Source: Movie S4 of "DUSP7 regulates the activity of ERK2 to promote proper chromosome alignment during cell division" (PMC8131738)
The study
The authors deplete, overexpress or mutate DUSP7 and ERK2, or use inhibitors of the MEK/ERK pathway, in cultured human cells, and examine dividing cells by fixed and live imaging.

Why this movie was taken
It is a live recording of one representative HCT116 (human colorectal cancer) cell transfected with siRNA against DUSP7. The cells express the histone H2B fused to GFP, so the signal, shown in grey, marks chromatin. This is the GFP channel; Movie S3 is listed as the bright-field channel, and Movies S1 and S2 show a control-siRNA cell. Cells were synchronised with thymidine and imaged from six hours after release for 18 hours (20x air objective, 37 °C, 5% CO2), one image every 5 min. This file is a small single-panel crop with about 29 distinct images, many repeated in the video. No clock or scale bar is known; the clip's start within the recording is not stated.

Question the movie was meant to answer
How does the chromatin of a DUSP7-siRNA cell behave during division, and how long does division take?

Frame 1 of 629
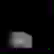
The cell is most likely still in interphase, probably G2. H2B-GFP, a histone built into nucleosomes, shows its chromatin as one broad, fairly evenly lit mass with a slightly brighter patch, not the compact, intense bar or plate of mitotic chromosomes. Early prophase can't be excluded, because compression blurs fine texture and makes the nuclear outline angular.

Thymidine stalls cells around the G1/S boundary by unbalancing nucleotide pools. Once released, they finish replication and approach mitosis together. Normally, CDK1–cyclin B then drives condensin-dependent compaction and nuclear envelope breakdown, and microtubules capture kinetochores and bring the chromosomes to the spindle equator. Unattached kinetochores sustain the spindle checkpoint, which restrains APC/C. When it is satisfied, APC/C triggers cyclin B and securin destruction, separase cuts cohesin, and the sister chromatids part.

DUSP7 is a phosphatase known from other work to remove the activating phosphates from ERK1/2, so its depletion could leave ERK2 more active. The experiment asks whether that alters chromosome alignment, segregation or mitotic timing. The chromatin can report condensation, alignment and separation here, but the spindle, kinetochores and ERK activity are unlabelled, and one cell without its control cannot establish an effect.

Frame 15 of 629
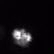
The cell has most likely entered mitosis and reached prometaphase. Its H2B-GFP chromatin has gone from one mottled oval filling the nucleus to a smaller, much brighter, irregular mass, with two uneven clumps joined by a thinner bridge. No GFP need be made for this: the total signal stays within a few per cent while the chromatin's outline shrinks by about a quarter, so condensin-driven compaction is probably packing the same histones into less space. Rounding probably adds little, because the bright-field companion (Movie S3) shows the cell already nearly round one image earlier. The smooth nuclear outline is gone, consistent with envelope breakdown, though the envelope is unlabelled.

The switch is abrupt, falling between two consecutive images and so within about 5 min. The gradual emergence of texture beforehand is the compressed video sharpening a single image, so late G2 or prophase fits the start.

The clumps are unequal and still connected, which argues against anaphase; microtubules are probably still gathering chromosomes. The dim region beside them may be out-of-focus chromosomes or residue of the previous image. Apoptotic condensation could look similar, and later alignment would exclude it.

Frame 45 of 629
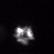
The cell is still in prometaphase, and its chromosomes have been rearranged rather than aligned. In a single 5-min step, the clumped H2B-GFP chromatin has opened into a rough ring: two bright masses on opposite sides and a dimmer curved band closing the third, around a chromatin-poor centre. In other human cells, prometaphase chromosomes often form such a ring around the nascent spindle, as microtubules and chromosome-arm motors push arms outward before kinetochores become bioriented. That is probably happening here, though the spindle is unlabelled.

The dim band now has its own defined shape, so the earlier haze was more likely out-of-focus chromosomes than residue of the previous image. Three unequal, still loosely linked masses argue against anaphase. A multipolar spindle or apoptotic fragmentation could also give this shape; later congression into a single plate would argue against both. Scattered chromosomes are normal this early, and the control cell of Movie S2 also starts with separated clumps, so this does not indicate an effect of DUSP7 depletion.

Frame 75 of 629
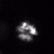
The cell remains in prometaphase: its chromosomes are still being moved about, but have not gathered into one plate. In one 5-min step, one of the two bright H2B-GFP masses has loosened into a compact knot and fainter strands, while the opposite mass has stayed dense and now joins those strands through a bridge. The dim band has thickened, and a darker gap separates it from the rest, so the ring has become more of an arch facing a separate group.

Kinetochores probably keep gaining, losing and correcting microtubule attachments, so chromosomes shift individually; unattached ones would keep the checkpoint on. Cell or spindle rotation could contribute, and the dim group may simply lie out of focus. The gap is not anaphase, because the groups are unequal and no plate preceded it. Fine projections resembling chromosome arms weaken the apoptosis reading slightly, but a multipolar spindle remains possible. At 10 min after condensation, this is not a delay.

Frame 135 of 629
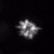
The cell has probably organised its chromosomes into a prometaphase rosette: kinetochores held near the nascent spindle while arms are pushed outward. The separate dim group has rejoined the rest, and H2B-GFP chromatin now forms rod-like spokes around one chromatin-poor centre. The rosette forms in the first of two 5-min steps and persists in the second, while individual spokes shift and the densest mass spreads out, so chromosomes are still moving within a stable arrangement. In HeLa cells, dynein draws kinetochores rapidly onto the sides of spindle microtubules to make the rosette, a normal step before congression, while chromokinesins are thought to push arms away (PMC5832872). The same probably happens here, but neither motors nor microtubules are labelled.

This revises the arch-and-gap picture: it was probably a tilted or partly out-of-focus ring. Distinct arms make apoptotic fragmentation unlikely, and a single centre weakens the multipolar reading. However, a rosette viewed down the spindle axis can also be a forming or complete metaphase plate, so the lack of a bar does not prove failed alignment. The sisters have not visibly separated about 20 min after condensation, which is not a delay.

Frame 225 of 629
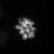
The cell is still holding its sister chromatids together while its chromosomes are redistributed, with no sign of anaphase. The rosette persists for the first 10 min of this 15-min interval as its spokes shift. Then, in the last 5-min step, its chromatin-poor centre is replaced by H2B-GFP-bearing clumps separated by narrow gaps, and the longest outward spikes shorten.

In other human cells, chromosomes move from the prometaphase rosette to the spindle equator, form a ring there, and become bioriented as kinetochores gain end-on attachments (PMC5832872). That could be happening here, with the equator seen roughly from a pole. Spindle tilt or a focus change could also hide the centre, and the clumps' scatter leaves incomplete alignment possible. The unlabelled checkpoint is probably still restraining APC/C, or has only just been satisfied.

At 35 min after condensation, this cell has already waited slightly longer than the control-siRNA cell of Movie S2, which separated its sisters at about 30 min. The difference is still only one image, and one cell of each kind cannot show that DUSP7 depletion caused it.

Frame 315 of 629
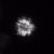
The cell is probably still in prometaphase or metaphase, its chromosomes held around a spindle seen roughly end-on. Over these 15 min the H2B-GFP chromatin reopens into a rosette, with spokes pointing outward around a dim centre. The filled centre in my last note did not persist, so it was more likely chromosome movement, tilt or focus than a lasting change from ring to filled plate.

In the last 5-min step, the chromosomes draw into a tighter group. The longest spokes shorten, and two brighter arcs face each other across a darker cleft. The plate may be tightening as kinetochores become bioriented, or turning towards a side view. Early anaphase is possible, but the arcs remain joined on one side and fine arms still point outward, whereas separating sisters usually trail their arms towards the midzone. Wider separation would settle this.

At 50 min after condensation, without clear separation, a prolonged checkpoint signal would fit but is not shown, and neither is its link to DUSP7 loss. In the control cell of Movie S2 a compact bar is present from about 15 min, although a plate seen end-on here could be missed.

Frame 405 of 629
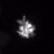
The cell is still in mitosis without anaphase, and its chromosomes are leaving the ring without yet showing a clear plate. The two arcs first rejoin as a closed H2B-GFP ring, so the early anaphase I left open is now very unlikely. Over the next two images (10 min), the ring breaks up: compact bright knots appear, rods cross the once chromatin-poor centre so that it is now the densest part, and fainter arms reach well outside the group.

Two readings fit. The spindle may be tilting so that some chromosomes are seen end-on or stacked in depth, which would explain the knots and the filled centre; or kinetochore attachments are still unstable and chromosomes are moving individually. Partial sister separation (cohesion fatigue) is less likely, because in other human cells it follows a prolonged bioriented metaphase (PMC3149067), which has not been shown here. Spindle-pole disruption remains possible; distinct rods make apoptosis less likely, but the knots keep it open.

At 65 min after condensation, about twice the control cell's wait in Movie S2, persistent checkpoint signalling is a likely explanation. This fits a delay after DUSP7 depletion, but one cell of each kind cannot prove it.

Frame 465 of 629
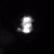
The cell has probably gathered nearly all its chromosomes into a metaphase plate, now seen roughly edge-on. Over two images (10 min), the scattered rods and knots draw into a tighter, oblique ring, and this then becomes a short, thick, intensely bright bar of H2B-GFP chromatin. The intermediate tilt suggests that the spindle turned from an end-on to a side view while chromosomes congressed. Total signal is nearly unchanged, so the brightness comes from chromatin stacked along the light path or packed more tightly.

A single bar weakens the multipolar, cohesion-fatigue and apoptotic explanations. Yet the bar is only about 1.5 times as long as wide, against more than twice in the control cell of Movie S2, so the plate is probably still tilted or more loosely packed.

A small, dimmer chromatin body lies to one side, faintly joined to the plate near one end. It carries at most about 4% of the signal, roughly one or two of this line's approximately 45 chromosomes. It may be an unaligned chromosome or a protruding arm. An unaligned chromosome with an unattached kinetochore could keep the checkpoint active. Sisters have not separated 75 min after condensation.

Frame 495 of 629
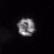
The cell is still in mitosis, and its spindle has probably swung so that the chromosome plate faces us again. Within one image (5 min), the thick bar of H2B-GFP chromatin becomes a compact ring about as wide as the bar was long, as expected if one disc of chromosomes turns. Most of the chromatin also looks dimmer while the total signal holds, which fits less stacking along the light path rather than decondensation. Cortical dynein pulling on astral microtubules probably drives such rocking, though neither is labelled; breakdown of the plate into a looser rosette is a less likely alternative.

The small outlying body is no longer distinct. It may have joined the plate, or it may be the faint rod now crossing the ring's centre, where a chromosome near a pole would project in this view. Alignment is therefore not proven complete.

A narrow cleft sets off one brighter arc, but the groups are unequal, so this is not clear anaphase. At 80 min after condensation, checkpoint restraint of APC/C remains the likely reason for waiting.

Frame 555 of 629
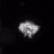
The cell is still in mitosis without visible sister separation, and its chromosome plate is probably tilting back towards a side view. Over two images (10 min), the H2B-GFP ring first becomes about a tenth broader, dimmer and hazier, then flattens into a brighter oval mass with only a small dark cleft inside. Projection of a tilted disc would shorten one axis and stack chromatin in depth, though real tightening of the plate could contribute. The narrow cleft beside the bright arc in my last note did not widen, which further weakens anaphase.

Two rods now extend from one face of the mass, one of them joined to a bright knot near the centre. They may be the arms of a chromosome whose centromere faces the spindle, or incompletely aligned chromosomes; resolution cannot separate these. A few unattached kinetochores could keep the checkpoint on and APC/C restrained, 90 min after condensation. That is about three times the wait of the control cell in Movie S2 and fits prolonged mitosis, but implicating DUSP7 loss needs many cells of each kind.

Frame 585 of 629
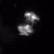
The cell has entered anaphase: its chromatin has split into two well-separated groups within one 5-min step, by 95 min after condensation. The checkpoint was therefore most likely satisfied, letting APC/C mark securin and cyclin B for destruction and separase cut cohesin. Shortening kinetochore fibres and an elongating spindle probably then pulled the sisters apart. This abrupt step after a long wait fits a switch-like release; the control cell of Movie S2 took it at about 30 min.

The two H2B-GFP masses indicate a bipolar division, making the multipolar and apoptotic readings very unlikely. Arms trail from the brighter group towards the midzone, as expected when kinetochores lead. The other group is broader and dimmer, probably because it is tilted more towards us; the groups hold about 46% and 54% of the total signal, so DNA was shared roughly equally. No furrow is visible in the bright-field companion, whereas the control already has one in its first anaphase image.

A faint strand nearly spans the gap on one side, where the control's gap is empty. It is chromatin rather than residue of the previous image, since other areas the plate has left are dark. It could be long trailing arms, a lagging chromosome or a chromatin bridge; only persistence would favour a bridge, and no later image exists.

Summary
A dividing cell compacts its chromosomes, attaches them to the spindle and delays sister separation until the spindle checkpoint releases APC/C. Only H2B-GFP chromatin is visible here; the machinery is inferred from other work. The file holds 21 distinct images, evenly repeated; times take 5 min per image and count from condensation.

The cell starts in late G2 or prophase, and its chromatin condenses abruptly (frame 15, 0 min). Chromosomes form scattered clumps and an open ring (frames 45–75, to 10 min), then a rosette (frame 135, 20 min), probably around the nascent spindle. Rosettes and rings recur until one breaks up towards frame 405 (65 min). A bar, probably a metaphase plate seen roughly edge-on, appears at frame 465 (75 min), with a small chromatin body beside it. The plate then seems to turn face-on and partly back. By frame 585 (95 min) sisters have separated into two groups, so cohesin cleavage has probably followed checkpoint release. The division is bipolar, with no sign of apoptosis.

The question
The movie answers this partly. Chromatin condenses (frame 15), spends about an hour in rings and rosettes, forms an apparent plate with possibly one chromosome outside it (frame 465), and divides into two roughly equal groups (frame 585). Condensation to visible anaphase takes about 95 min, give or take 5 min. The control-siRNA cell of Movie S2 takes about 30 min, with a bar-like array from about 15 min, so this cell takes about three times as long. Total division time is not shown, because envelope breakdown, cytokinesis and nuclear reformation are not seen. When alignment finished is also unclear, since an end-on plate resembles a prometaphase rosette. The long wait fits delayed alignment and mitotic exit after DUSP7 depletion, but one chosen cell of each kind cannot establish cause.

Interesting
First, the chromosome array alternates between ring and bar (frames 465–555), suggesting that the spindle rocks in depth, whereas the control's bar holds its orientation. Weak or unbalanced cortical pulling could cause this. I am moderately confident; 3D imaging with labelled spindle poles and cortical dynein, in control and depleted cells, would test it.

Second, a small body lies off the plate 20 min before anaphase (frame 465), with roughly the signal of one or two chromosomes. It could be a late-congressing chromosome keeping the checkpoint active, or just a protruding arm. My confidence is low; labelled centromeres and Mad1 or Mad2 would distinguish these. An siRNA-resistant DUSP7, active or phosphatase-dead, and MEK inhibition would test whether ERK signalling matters.

Third, a faint strand nearly spans the anaphase gap (frame 585), which is empty in the control. It could be trailing arms, a lagging chromosome or a bridge, perhaps from merotelic attachment or incomplete decatenation. In HCT116 cells, delaying alignment by depleting the chromokinesin Kid increased lagging chromosomes and micronuclei (PMC6359495). I am confident it is chromatin but not which kind; faster imaging, centromere and PICH staining, and micronucleus counts in daughters would test it.

